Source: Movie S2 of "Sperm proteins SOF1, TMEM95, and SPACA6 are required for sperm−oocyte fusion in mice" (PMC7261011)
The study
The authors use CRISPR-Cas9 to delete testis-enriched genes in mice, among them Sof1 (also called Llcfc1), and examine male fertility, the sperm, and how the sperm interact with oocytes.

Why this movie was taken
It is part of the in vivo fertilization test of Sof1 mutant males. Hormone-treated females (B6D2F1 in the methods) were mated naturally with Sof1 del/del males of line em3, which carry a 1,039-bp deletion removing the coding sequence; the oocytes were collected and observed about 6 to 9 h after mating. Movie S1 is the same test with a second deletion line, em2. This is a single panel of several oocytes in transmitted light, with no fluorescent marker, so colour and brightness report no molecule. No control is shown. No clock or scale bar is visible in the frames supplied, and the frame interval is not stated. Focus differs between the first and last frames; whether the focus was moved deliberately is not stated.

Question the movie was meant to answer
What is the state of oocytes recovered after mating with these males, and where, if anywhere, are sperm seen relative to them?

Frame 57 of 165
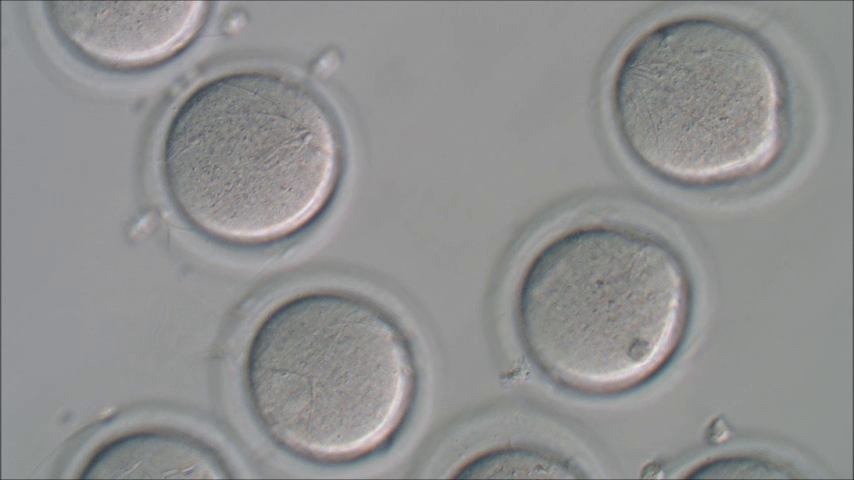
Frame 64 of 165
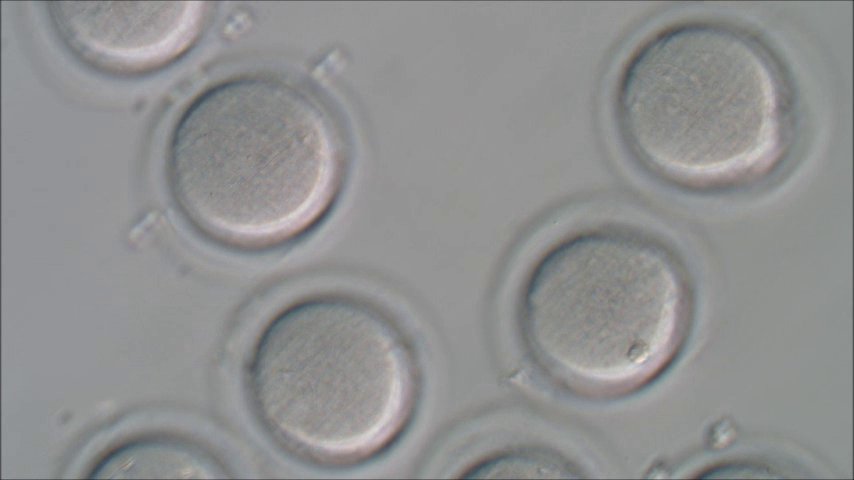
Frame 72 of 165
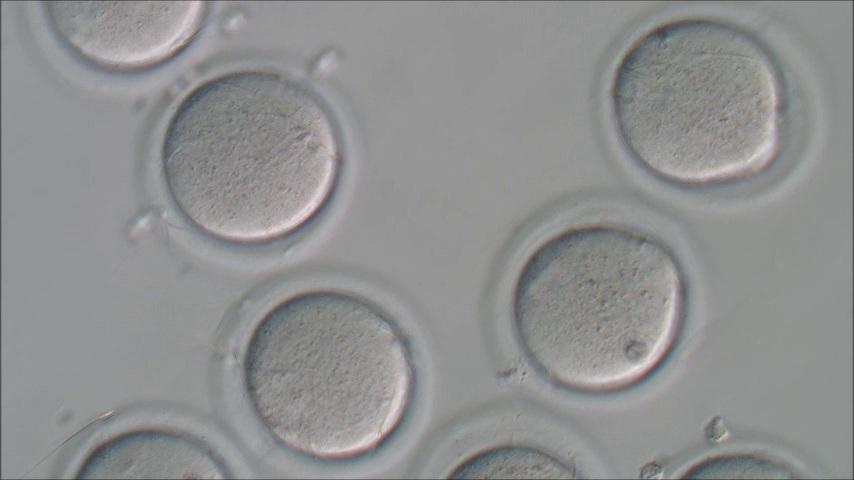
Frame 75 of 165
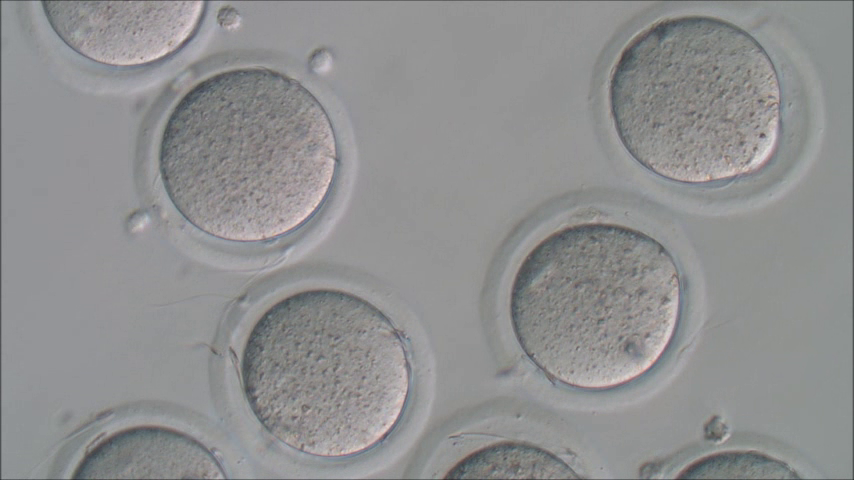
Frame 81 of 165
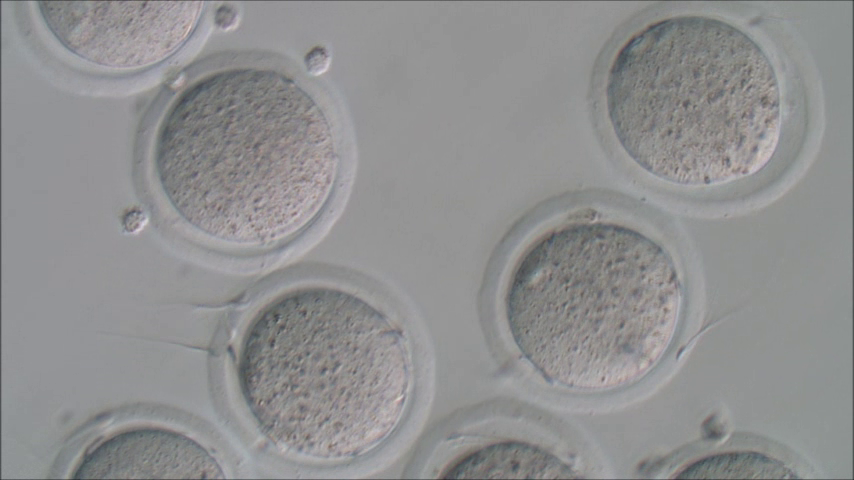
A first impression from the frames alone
Several tails lie almost parallel, with their heads gathered at one cortical site. Seen: in surface planes (about 64-72 and 108-122) a close-set group of fine lines ends at small bodies that keep their place. The lines change spacing but keep a common direction. Independent entry and random docking would not obviously give one shared orientation. Inference: possible causes are entry through the same zona slit, a locally adhesive patch of oolemma, confinement by the curved gap, or hydrodynamic alignment of neighbouring beating tails. Notes 4 and 10 describe the group but leave the cause of its order open.

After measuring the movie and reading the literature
A bundle of sperm tails on one egg
On one of four complete mouse eggs in this movie, two or three sperm lie with their heads side by side and their moving tails almost parallel, while two other tails beside the same spot point elsewhere, so this is a small local bundle of untested cause.

What cannot be tested comes first. This file has no depth scale, no membrane marker, no reliable beat phase and no wild-type control. Whether sperm gather there non-randomly, and why, is open.

Sperm lacking SOF1 cross the zona but cannot fuse, and collect between zona and egg. The source paper reports this. The first reader noticed near-parallel tails with gathered heads on one egg of Movie S2.

The bundle is there, on 1 of 4 complete eggs. In surface planes close lines run at about 40 degrees from bodies near the upper-right cortex. Strong lines number 1.41 per strip against 0.12 elsewhere on that egg. They move: profiles in successive distinct frames correlate at 0.55-0.87, against 0.73-0.98 on nearby cortex and 0.84-1.00 in Movie S1 texture. The heads stay within about a pixel.

Several measurements limit the claim. Two other tails at the site point elsewhere, one left and one right. The angle is favoured by the optics: egg texture without tails leans nearly the same way. An angle filter scores the other three eggs almost as high, and a blind scan for three-line patches also fires on static texture in Movie S1. A faint patch on another egg also varies between frames. A single-tail control shows a second dip, some frames are duplicates, and a lone tail appears twice at once. So the bundle holds two or three tails, not an exact number.

No equal bundle repeats. In Movie S3 one of seven eggs examined has a loose group running side by side, among tails crossing in many directions. Movie S1 shows none on four eggs, partly out of focus. S4 and S5, sampled, do not test it.

The likeliest account, inferred, is neighbouring sperm held by their heads in a thin curved gap, with tails lying alongside. The nearest paper opened, a live study of mouse eggs, describes single tails constrained by egg, zona and head binding. Local alignment is known in clustered bull sperm. Under random placement three heads fall together in about 7-19% of seven-egg sets with six to eight sperm each. With one site picked after viewing, that neither supports nor excludes chance.

What is left as new is one small group on one egg, a detail of a reported phenotype. Head maps over many eggs with fast 3D imaging would be needed to say more.

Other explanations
(1) Entry through one or neighbouring zona slits: about 17%. For: parallel tails from one spot; the lower-left egg has several tails side by side at its zona in frame 81. Against: no slit seen; two tails diverge. (2) Locally adhesive oolemma patch: about 8%; no marker, one site. A simulation with uniform random heads (10 um neighbourhood, 37.5 um radius, both assumed) gives three together in 7-19% of seven-egg sets at 6-8 sperm per egg and four together in under 1%. Our count at the site is 3 or more and chosen after viewing, so chance is neither supported nor excluded. (3) Hydrodynamic alignment or synchrony as main cause: about 8%; phase not recoverable. (4) Sperm on the outer zona: about 12%; focus does not settle it. (5) One tail repeated by fringes or frame blending, or egg texture: about 5%. Against: texture is static and these lines move; several separate lines persist across distinct frames. For: controls in checks score similarly on some static measures.

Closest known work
Nearest: PMC12894720 (opened at passages), live mouse IVF: heads bound to the oolemma, flagella beating in the perivitelline space, constrained by zona, oolemma and head binding, more so while part of the tail is still in the zona. Same setting; it follows individual sperm and the passages read do not describe a parallel group. Left as new: only one group of 2-3 near-parallel tails on one egg. PMC7261011 (source, opened): same sperm accumulating, no arrangement. PMC5466690 (opened at passages): bull sperm align locally in clusters in viscoelastic fluid, mostly not in standard medium; free swimming, other species. PMC9040664 (opened at passages): individual zona penetration slits; mouse sperm clustered heads-in at the uterotubal junction, speculated to beat together; different site. PMC4113993 (abstract only): Volvox flagella synchronise at close spacing. PMC10450504 (abstract only): JUNO and CD9 across oolemma compartments.

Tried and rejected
Angle filter as proof: other eggs score nearly as high. Dip counts: background 2.35 against 3.91, controls equal in a check. Blend regression: dominated by static edges. Blind scan for three-line patches: also fires on static Movie S1 texture and on crossing tails in S3, which led to the motion test. Shared 40-deg angle as biology: not clean. My earlier '0 repeats' was softened after the S3 enlargement. Searches returned no report of bundled sperm in the perivitelline space; absence is not proved.

